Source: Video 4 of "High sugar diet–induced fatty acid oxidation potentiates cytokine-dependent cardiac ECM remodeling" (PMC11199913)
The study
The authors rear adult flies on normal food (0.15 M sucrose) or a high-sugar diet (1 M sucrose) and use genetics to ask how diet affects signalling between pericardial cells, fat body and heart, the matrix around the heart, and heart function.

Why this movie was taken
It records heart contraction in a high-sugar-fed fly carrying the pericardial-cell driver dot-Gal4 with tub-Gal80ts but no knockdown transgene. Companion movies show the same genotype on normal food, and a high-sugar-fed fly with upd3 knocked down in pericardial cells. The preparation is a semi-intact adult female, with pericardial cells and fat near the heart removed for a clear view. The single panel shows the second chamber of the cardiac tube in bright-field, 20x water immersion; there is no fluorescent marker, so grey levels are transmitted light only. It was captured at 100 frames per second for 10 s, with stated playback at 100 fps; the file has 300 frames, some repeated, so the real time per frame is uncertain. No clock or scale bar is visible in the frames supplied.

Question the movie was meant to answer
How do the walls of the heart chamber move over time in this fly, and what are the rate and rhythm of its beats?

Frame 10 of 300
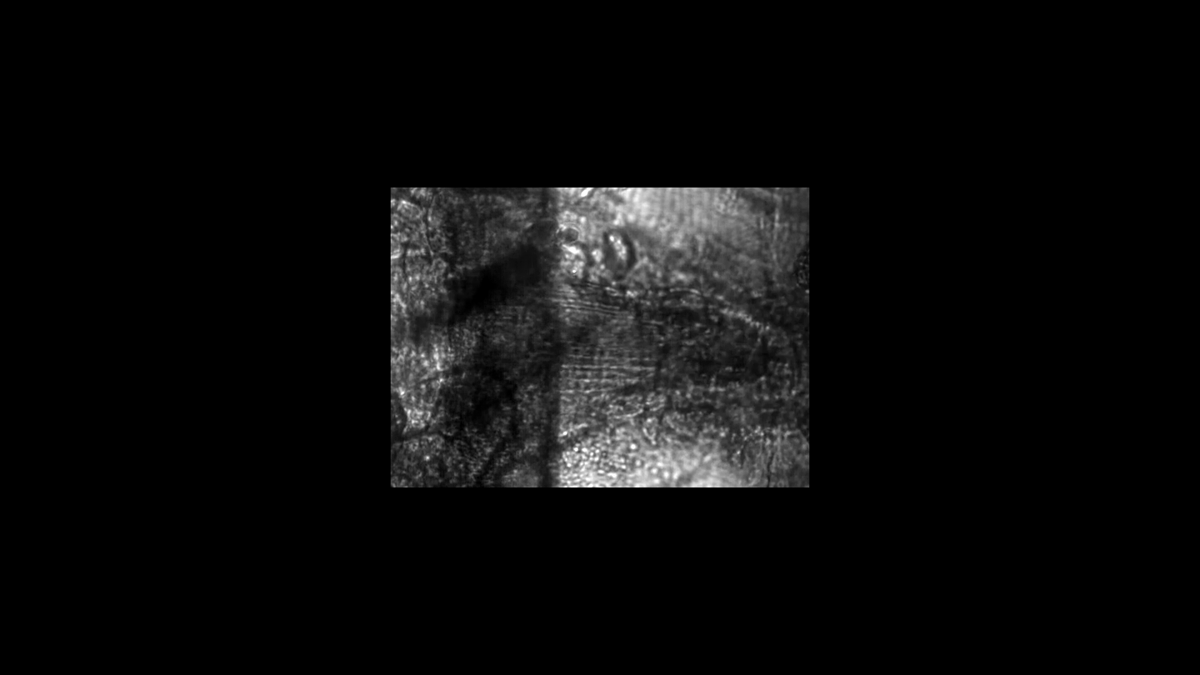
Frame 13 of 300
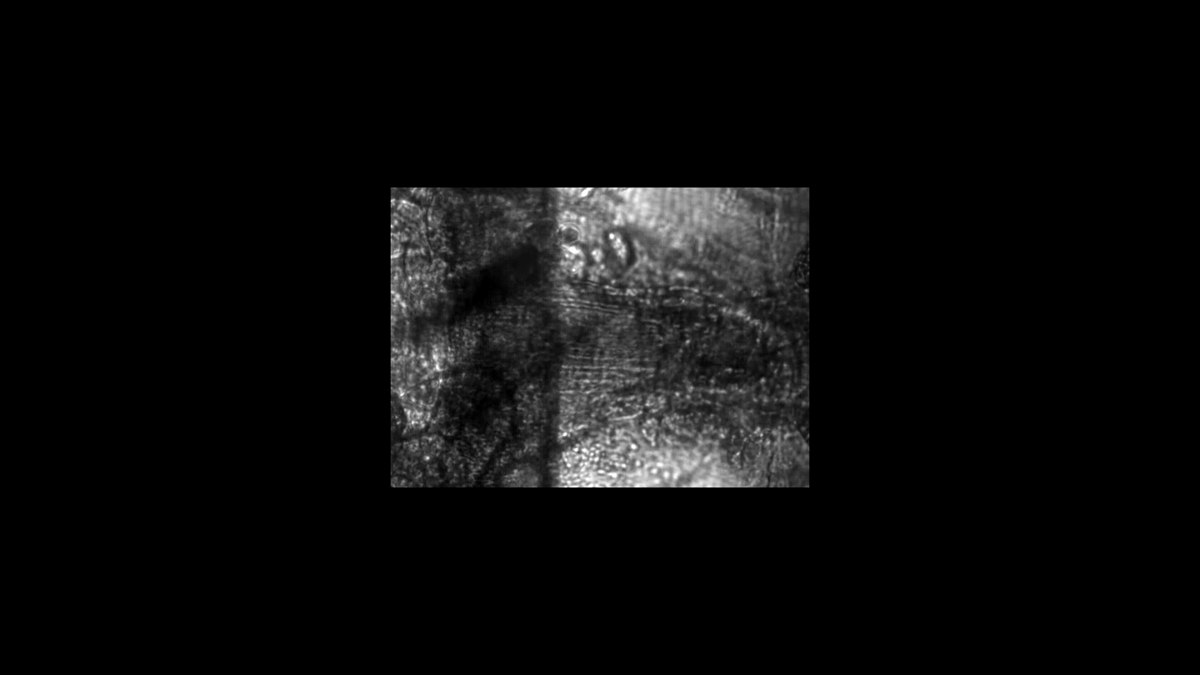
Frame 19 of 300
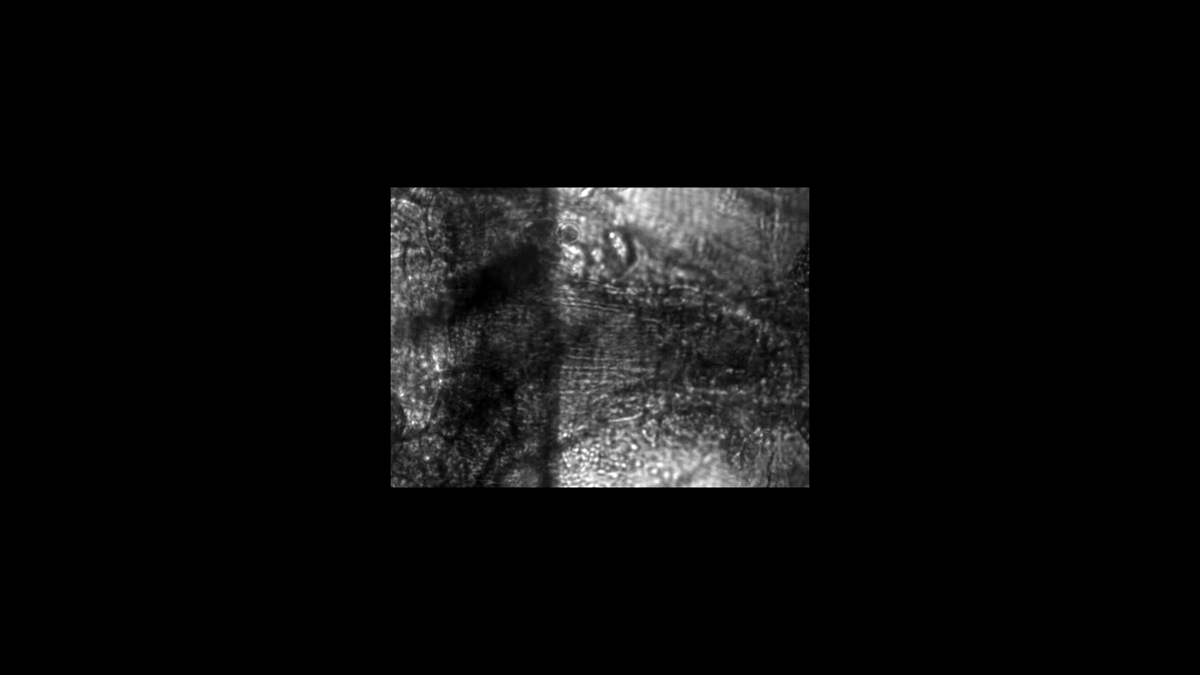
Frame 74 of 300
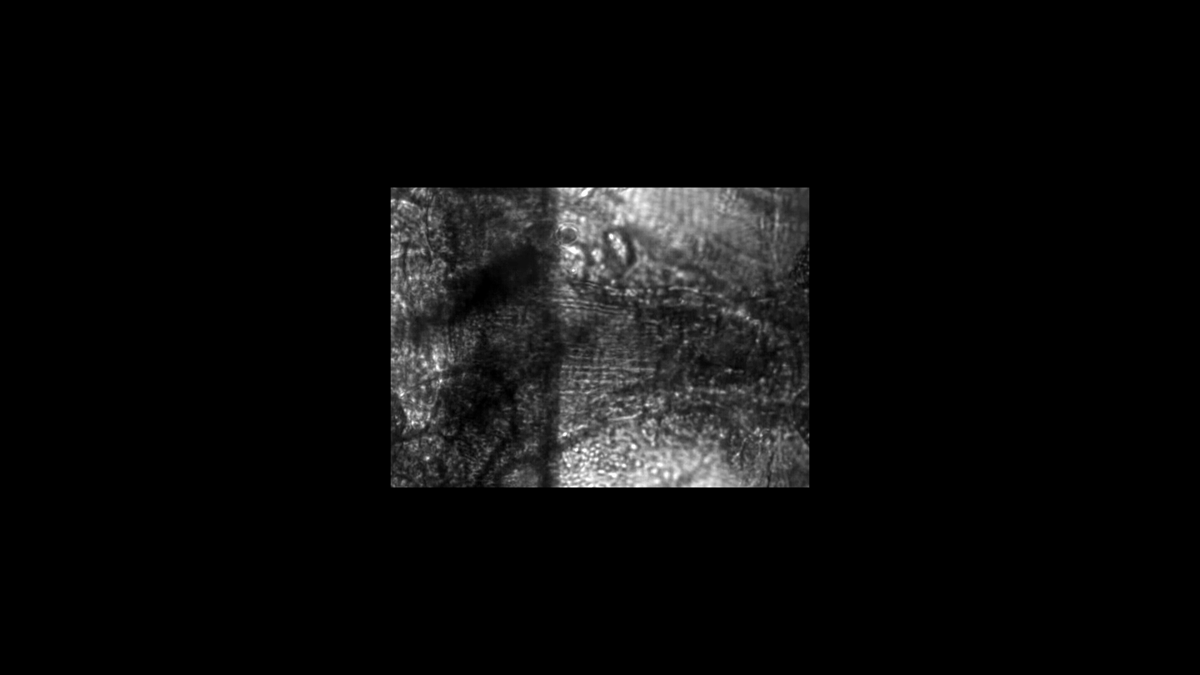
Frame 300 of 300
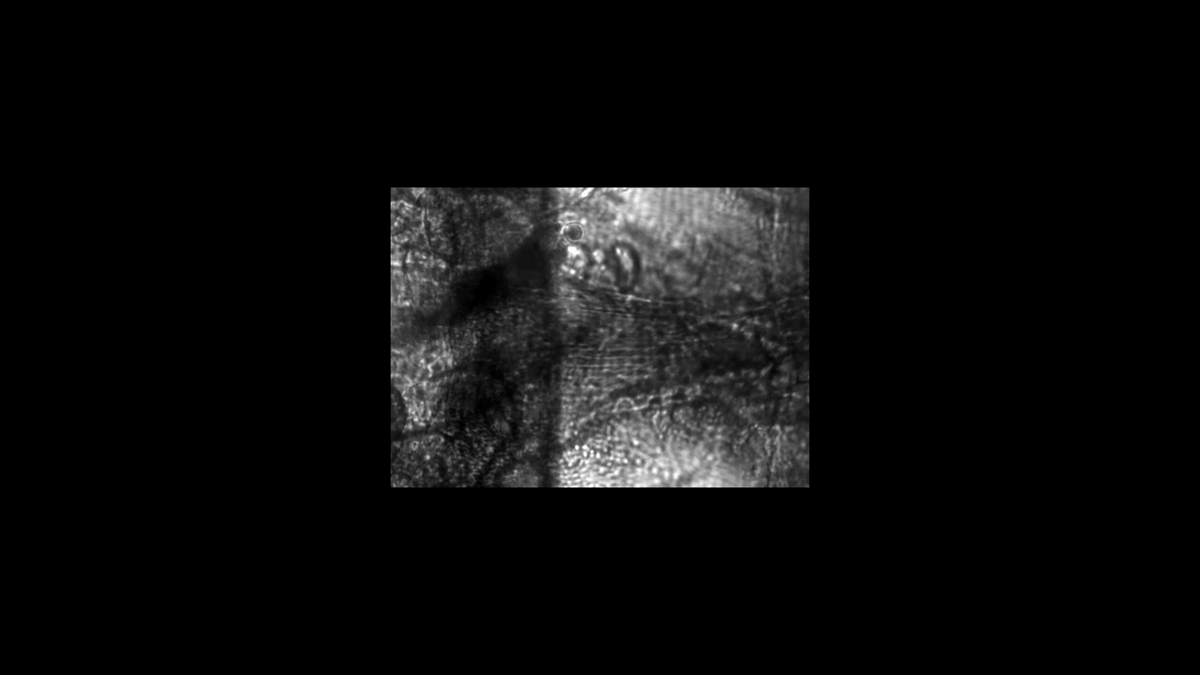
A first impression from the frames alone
Tissue away from the heart is jolted as each early beat begins. The kymograph line through the rounded bodies shows a brief extra disturbance far from the heart wall near frames 46-47, 157-158, 197 and 294, and almost nothing there in ordinary beats. Note 5 records the outermost body thrown aside at frame 47. Either the reversed contraction pulls on different tethers, or an alary or body-wall muscle twitch comes first and triggers the early beat by stretch. In the second case some of the apparent arrhythmia would begin outside the heart, in the dissected preparation, which would change how it is read as a diet effect (inference).

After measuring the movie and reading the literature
Early heartbeats tug side tissue after heart moves
In one fly, tissue beside the heart was pulled harder than usual in four early or doubled heartbeats, and in the three where order could be measured the heart wall moved first, which argues against a visible outside twitch starting those beats.

What could not be tested comes first. The file keeps about three in ten camera frames, there is no electrical or calcium signal, and no muscle was cut or silenced. What triggers the early beats is therefore unknown. The only companion with measurable early beats, V2, does not repeat the pattern: 0 of 2 early beats show reversed onset order or extra edge motion.

The jolt itself is real. The heart beats about every 17 frames, with early beats at 45, 156 and 293 and a fused one near 197. In all four, tissue above the rounded bodies changes more (10.2-11.6) than in any of sixteen ordinary beats (at most 8.7). It exaggerates a normal movement: every beat pulls the strip rightward, and two ordinary beats, 249 and 283, reach 1.3-1.4 pixels, close to the early beats' 1.55-2.14.

Who moves first? In 3 of 3 separable early beats the heart wall does, with the strip 0.2-0.7 frame later at the 40% threshold and the same order at two others. Only one of those lags exceeds the ordinary range. Advancing the strip's pixels by a frame makes the method report a lead clearly in two beats and barely in the third. Before beat 293 the strip moves slightly more than phase-matched ordinary relaxation (1.66 against at most 1.58), but its motion is falling while the heart's is rising. In the event at 197 the order is unresolved. A visible twitch coming first is thus unsupported, but one out of view, or a nerve driving both heart and alary muscle, is not excluded.

The reader's other idea, a reversed contraction, has partial support. Onset slopes in the three early beats are the lowest of nineteen, and five ordinary beats at a similar sampling phase all slope the other way. Yet the right edge does not lead the mid-heart; what is seen is lateness on the left. In two of the three beats the left was still relaxing, so refractoriness may contribute. The tug does not track slope among ordinary beats. Which end is anterior is not marked.

My reading (inference) is passive dragging by the heart, about 75%; late left activation as its cause, about 50%. This is one fly and says nothing about diet.

Fig. 2J very probably plots this recording, doubled beats included, as arrhythmia; Fig. S2 gives intervals. The passages read discuss neither direction nor neighbouring tissue. Ectopic and two-way beating in fly hearts are known.

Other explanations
1. A visible alary or body-wall twitch comes first and triggers the beat. For: before beat 293 the strip's step (1.66) is just above the phase-matched ordinary range (0.76-1.58). Against: at that step strip motion is falling (1.8 to 1.7) while the heart wall's rises (7.2 to 8.0); at 45 and 156 the pre-onset steps (1.42, 1.52) are not above range; strip onset follows the heart in 3 of 3. About 7%. A twitch out of view or between kept frames is not excluded.
2. Shared nerve drive to heart and alary muscle. For: glutamatergic transverse nerves innervate the conical chamber and alary muscles. Against: ordinary direction of pull and lag behind the heart, though a shared drive could also lag. Untested; about 13%.
3. Early beat on incompletely relaxed or refractory left tissue, no change of origin. For: 45 and 156 begin during relaxation. Against: 293 begins near rest; V2's coupled beats lack the effect. About 25% as the reason for late left motion; compatible with a passive tug.
4. Focus, compression or splice artefact. Against: localised, directional, four events, no repeated frames. Under 3%.

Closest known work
Nearest: PMC4087024 (opened), ectopic beats during or just after relaxation in fly hearts, commoner with age. Same: timing of the early beats. Differs: calcium in the conical chamber; passages read give no direction of spread or tissue tug.
PMC12965717 (opened): two-way beating and its innervation, citing Dulcis and Levine 2005 (not opened).
PMC3542070 (opened): high-sugar arrhythmia index; no direction in passages read.
PMC9515499 (opened): Piezo and mechanical stress; sustained stress, not twitch-triggered beats.
PMC10822924 (opened): no consistent link between alary contraction and heart rate in early studies.
PMC13542457 (opened): matrix proteins and contraction direction, infected mosquitoes.
Left as new: only that, in one fly, 3 of 3 separable early beats had altered left-right onset order with a larger passive tug.

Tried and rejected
Template tracking of the dark body and lower droplets lost lock. First loading of companions ran out of memory. Automatic beat detection failed for V6, partly V3, and V7's fused beats. Slope against tug: r -0.77 over all beats but 0.06 in ordinary beats, so no graded relation is claimed. V2's right-edge lag varies between beats (about 0.2-0.9 frame), possibly sampling phase, which warns that sub-frame lags are fragile. My earlier statement that the wall re-contracts before the strip at 197 was withdrawn on rereading a check: order there is unresolved.

